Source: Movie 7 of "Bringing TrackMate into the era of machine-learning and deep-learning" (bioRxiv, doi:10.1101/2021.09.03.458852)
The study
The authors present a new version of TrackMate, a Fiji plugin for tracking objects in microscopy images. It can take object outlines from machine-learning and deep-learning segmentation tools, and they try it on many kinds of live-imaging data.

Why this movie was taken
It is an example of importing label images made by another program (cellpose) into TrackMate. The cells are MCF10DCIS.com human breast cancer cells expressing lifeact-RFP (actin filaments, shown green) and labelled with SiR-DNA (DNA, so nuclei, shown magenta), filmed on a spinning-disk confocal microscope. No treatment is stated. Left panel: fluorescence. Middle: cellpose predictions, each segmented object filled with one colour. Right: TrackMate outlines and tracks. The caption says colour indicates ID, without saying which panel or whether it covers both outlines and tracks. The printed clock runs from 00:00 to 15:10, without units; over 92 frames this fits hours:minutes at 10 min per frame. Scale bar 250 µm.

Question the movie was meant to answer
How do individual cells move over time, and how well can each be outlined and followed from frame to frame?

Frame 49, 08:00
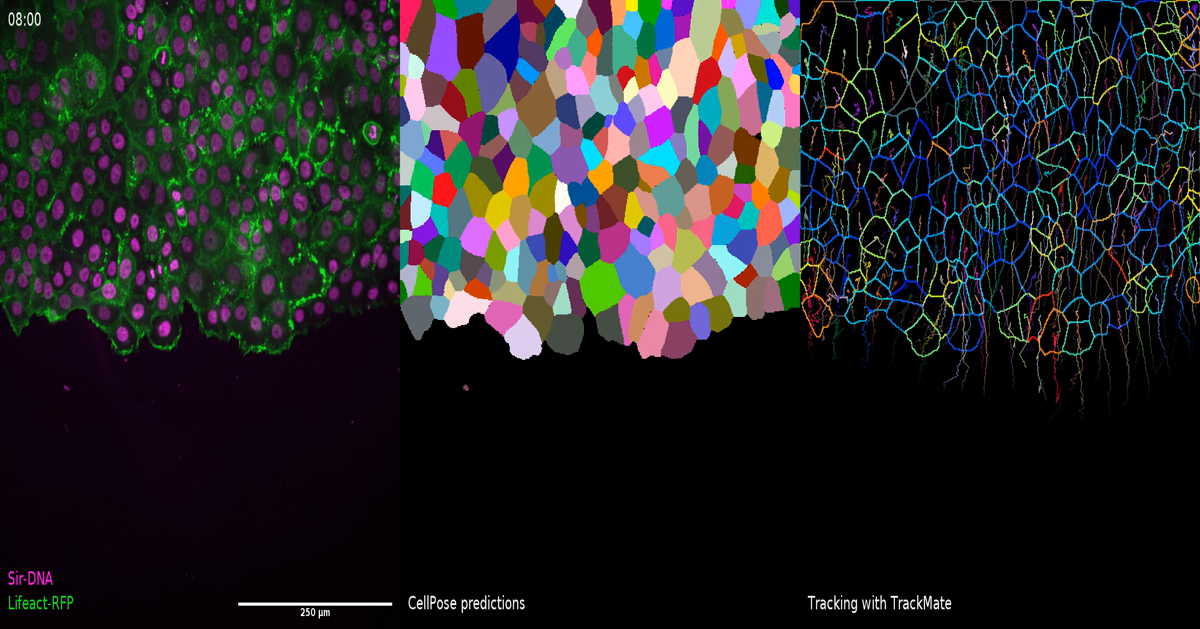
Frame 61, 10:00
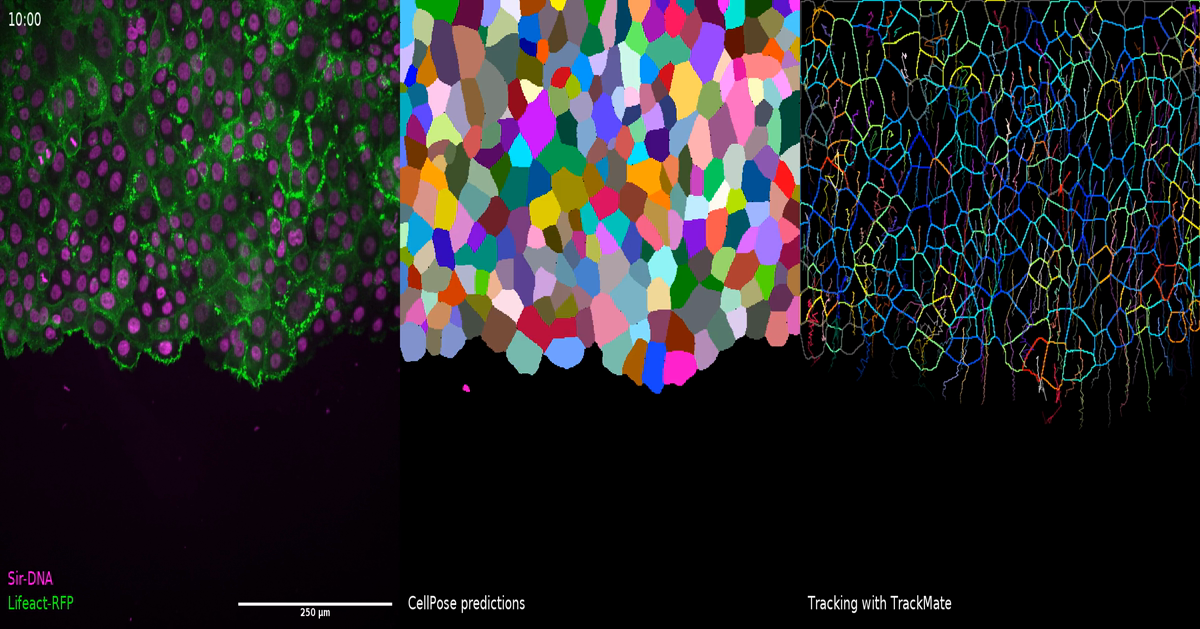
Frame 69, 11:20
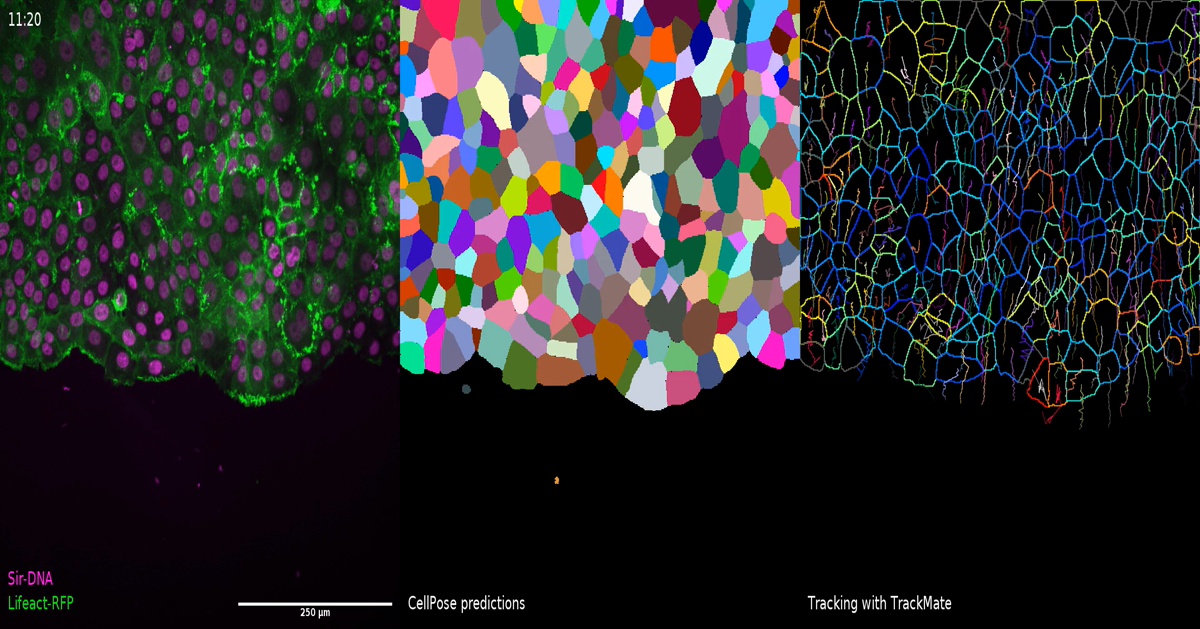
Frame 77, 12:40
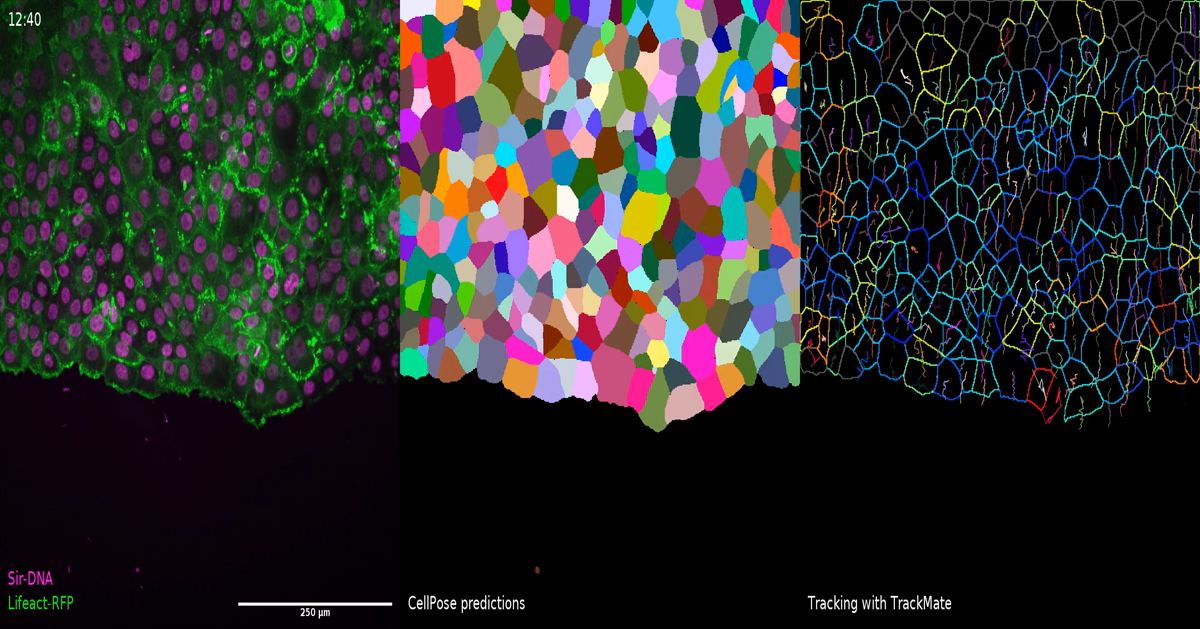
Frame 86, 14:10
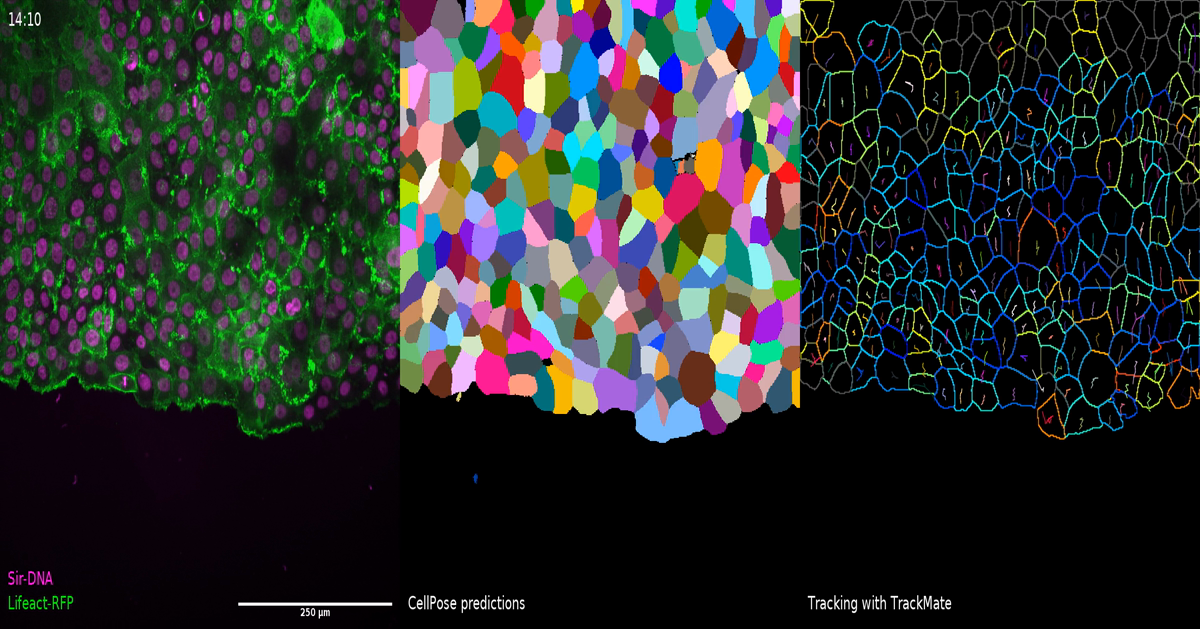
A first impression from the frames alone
Junctional lifeact rises regionally during sustained advance, without a matching rise in SiR-DNA. Frames: lifeact is modest and patchy in the first hours, then bright along many borders from about 07:00 to the end, mainly on the side that takes the lead. SiR-DNA does not brighten. Known: epithelial junctions can recruit actin under load. Inference: the moving rows may be reinforcing their junctions, so tension may build as the lead shifts to this side. Reporter accumulation, focus drift, or brighter cells moving in could look the same; a brief focus change is unlikely because the rise persists.

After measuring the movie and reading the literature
Actin label brightens everywhere, not specifically at borders
As this sheet of breast cancer cells advances, its actin label slowly brightens both at cell borders and inside cells by about the same factor, so the bright borders seen late do not by themselves show that junctions are being reinforced.

No tension, membrane-marker, z-stack or phalloidin test is possible with this movie, so the mechanism is untested. What can be tested is whether actin label rises at borders in particular. In 48 of 113 tracked cells the border/cytoplasm ratio rose; in most it did not.

The brightening itself is real. Mean green rises from 39 to 65 while SiR-DNA falls early and then stays level. Border label rose in 103 of 113 cells followed for at least 40 frames, cytoplasm in 102 and both in 97. It is uneven: right-half cells brighten faster, and the right edge travels further (174 against 133 pixels).

The step to reinforced junctions fails. Using the movie's own cellpose panel, border signal rose 1.34-fold and cytoplasm 1.42-fold, the result the first reader named as refuting. On the right, where reinforcement was proposed, the ratio rose in 25 of 58 cells. A nominal 10% artificial border addition was easily detected. Scaling the early border pixels by the cytoplasmic rise predicts that 6.8-8.1% exceed a fixed brightness; 7.2% do. The eye sees borders appear because the brightest structures pass visibility first.

The timing also fails. The rise is nearly straight from frame 1. Right-side cells were brightening before 07:00 and left-side cells caught up in rate later. A bright arc by the second bulge is already in the first frame.

Why cells brighten is open. Uniform haze alone predicts only 1.6% bright border pixels and is rejected. A proportional cause, such as reporter accumulation or detection gain, fits better, yet dim and bright cells gain similar absolute amounts, which may be regression to the mean. Nuclear sharpness and size hardly change, but one plane cannot exclude slow focus drift. Bleach correction is described for another movie; none was found stated for this one.

Some results run against me. One local-contrast measure rises; excluding nuclei it falls across the sheet but rises transiently on the right around frame 43. At that time the whole sheet and left half hold more bright border pixels than scaling predicts. The brightest right-side border pixels slightly outpace cytoplasm, and 15 far-right tracks show an early excess. I keep these as a weak lead.

The paper uses this experiment only for tracking; Fig. S6b, its figure, plots no intensity, nor do Figs 1 and 2. The nearest paper opened shows true junctional actin gain in HUVEC monolayers. No other movie allows repetition.

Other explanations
1. Junction reinforcement under load as main cause (about 5%). For: right edge advances further (174 v 133 px) and brightens more; p90 excess and transient contrast rise on the right. Against: ratio rises in only 25 of 58 right-side tracked cells; the excess is absent after 07:00; cells behind the second bulge show no detectable excess (0.060 [-0.393,0.199], n=23, a weak test). Tension itself is untested. A small or short-lived local contribution is not excluded.
2. Slow focus or sheet-thickness change (about 8%). For: one plane; both channels flicker together by several percent around frames 41-50. Against: nuclear edge sharpness 2.24 to 2.14, nuclear size 150 to 143 px. Cannot be excluded without z.
3. Display scaling, lamp change or bleach correction (about 5%). The methods state bleach compensation for another movie (focal adhesions); I found no processing stated for this one. Against: flat green background, but it is near black clipping and weak evidence; static debris stays 30-41 in green over frames 25-73, 33-37 over frames 55-73, but it may be SiR crosstalk. A global gain would not by itself explain the right-left difference.
4. Brighter cells moving in (contributes; about 4% as main cause). Against: 103 of 113 tracked cells brighten themselves; the entry zone is not brighter early (46.7 v 45.3), slightly brighter late (77.2 v 72.0). For: by position, x>=300 border/cytoplasm goes 1.29 to 1.52, while tracked cells there show no such median rise (0.97), consistent with replacement of the dim corner cells.
5. Crowding: nuclei per 10,000 px 13.9 to 16.5, but tracked cells grow (area x1.16); brightening correlates weakly with shrinkage (rho -0.33 border, -0.25 cytoplasm). Partial at most.

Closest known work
Nearest: PMC13137838 (opened in passages): HUVEC monolayers gain junctional actin with density/maturation and shear load, imaged with LifeAct-mCherry. Same: junctional actin rising in a monolayer under changing density or load. Differs: endothelial, actin redistributes with total actin unchanged, perturbed and laser-cut; here border and cytoplasm rise together and nothing is perturbed.
PMC3215179 (opened in passages): vinculin and F-actin at MDCK wound-edge contacts, myosin-dependent vinculin recruitment. Differs: wound-edge contacts, drug tests.
PMC5379206 (opened in passages): expanding MDCK islands, stress maps, F-actin/E-cadherin at 3, 6, 9 h. Differs: fixed staining, HGF.
PMC4632289 (opened): a CMV-driven reporter changes level with hypoxia in neurons; same caution that reporter level can mimic dynamics. Differs: neurons; promoter of this line not found.
PMC8576398 (opened in passages): high Lifeact level perturbs actin in zebrafish heart.
PMC5962532 (search abstract only): SiR-DNA can trigger DNA damage responses.
FiloQuant was searched for and not found.
Left as new: nothing established; only the weak early right-side excess in novel_case.

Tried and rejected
Onset at 07:00: rejected, near-linear rise. Splice or step: no duplicate frames; the largest one-frame step in the sheet median is 4 grey levels at frame 42, shared with SiR-DNA and largely reversed at the next frame. Border width: 1, 2, 3 px give ratios 1.49-1.43, 1.42-1.37, 1.36-1.31. Uniform added haze as sole cause, which my first draft favoured: rejected, 0.016 predicted v 0.072 observed bright border pixels. Incoming bright cells as sole cause: rejected. First script ran out of memory, rerun in a check. Limits: linking was by label overlap with no manual check of tracks; the segmentation was checked by eye on three frames; neighbouring cells share borders, so cells are not fully independent.

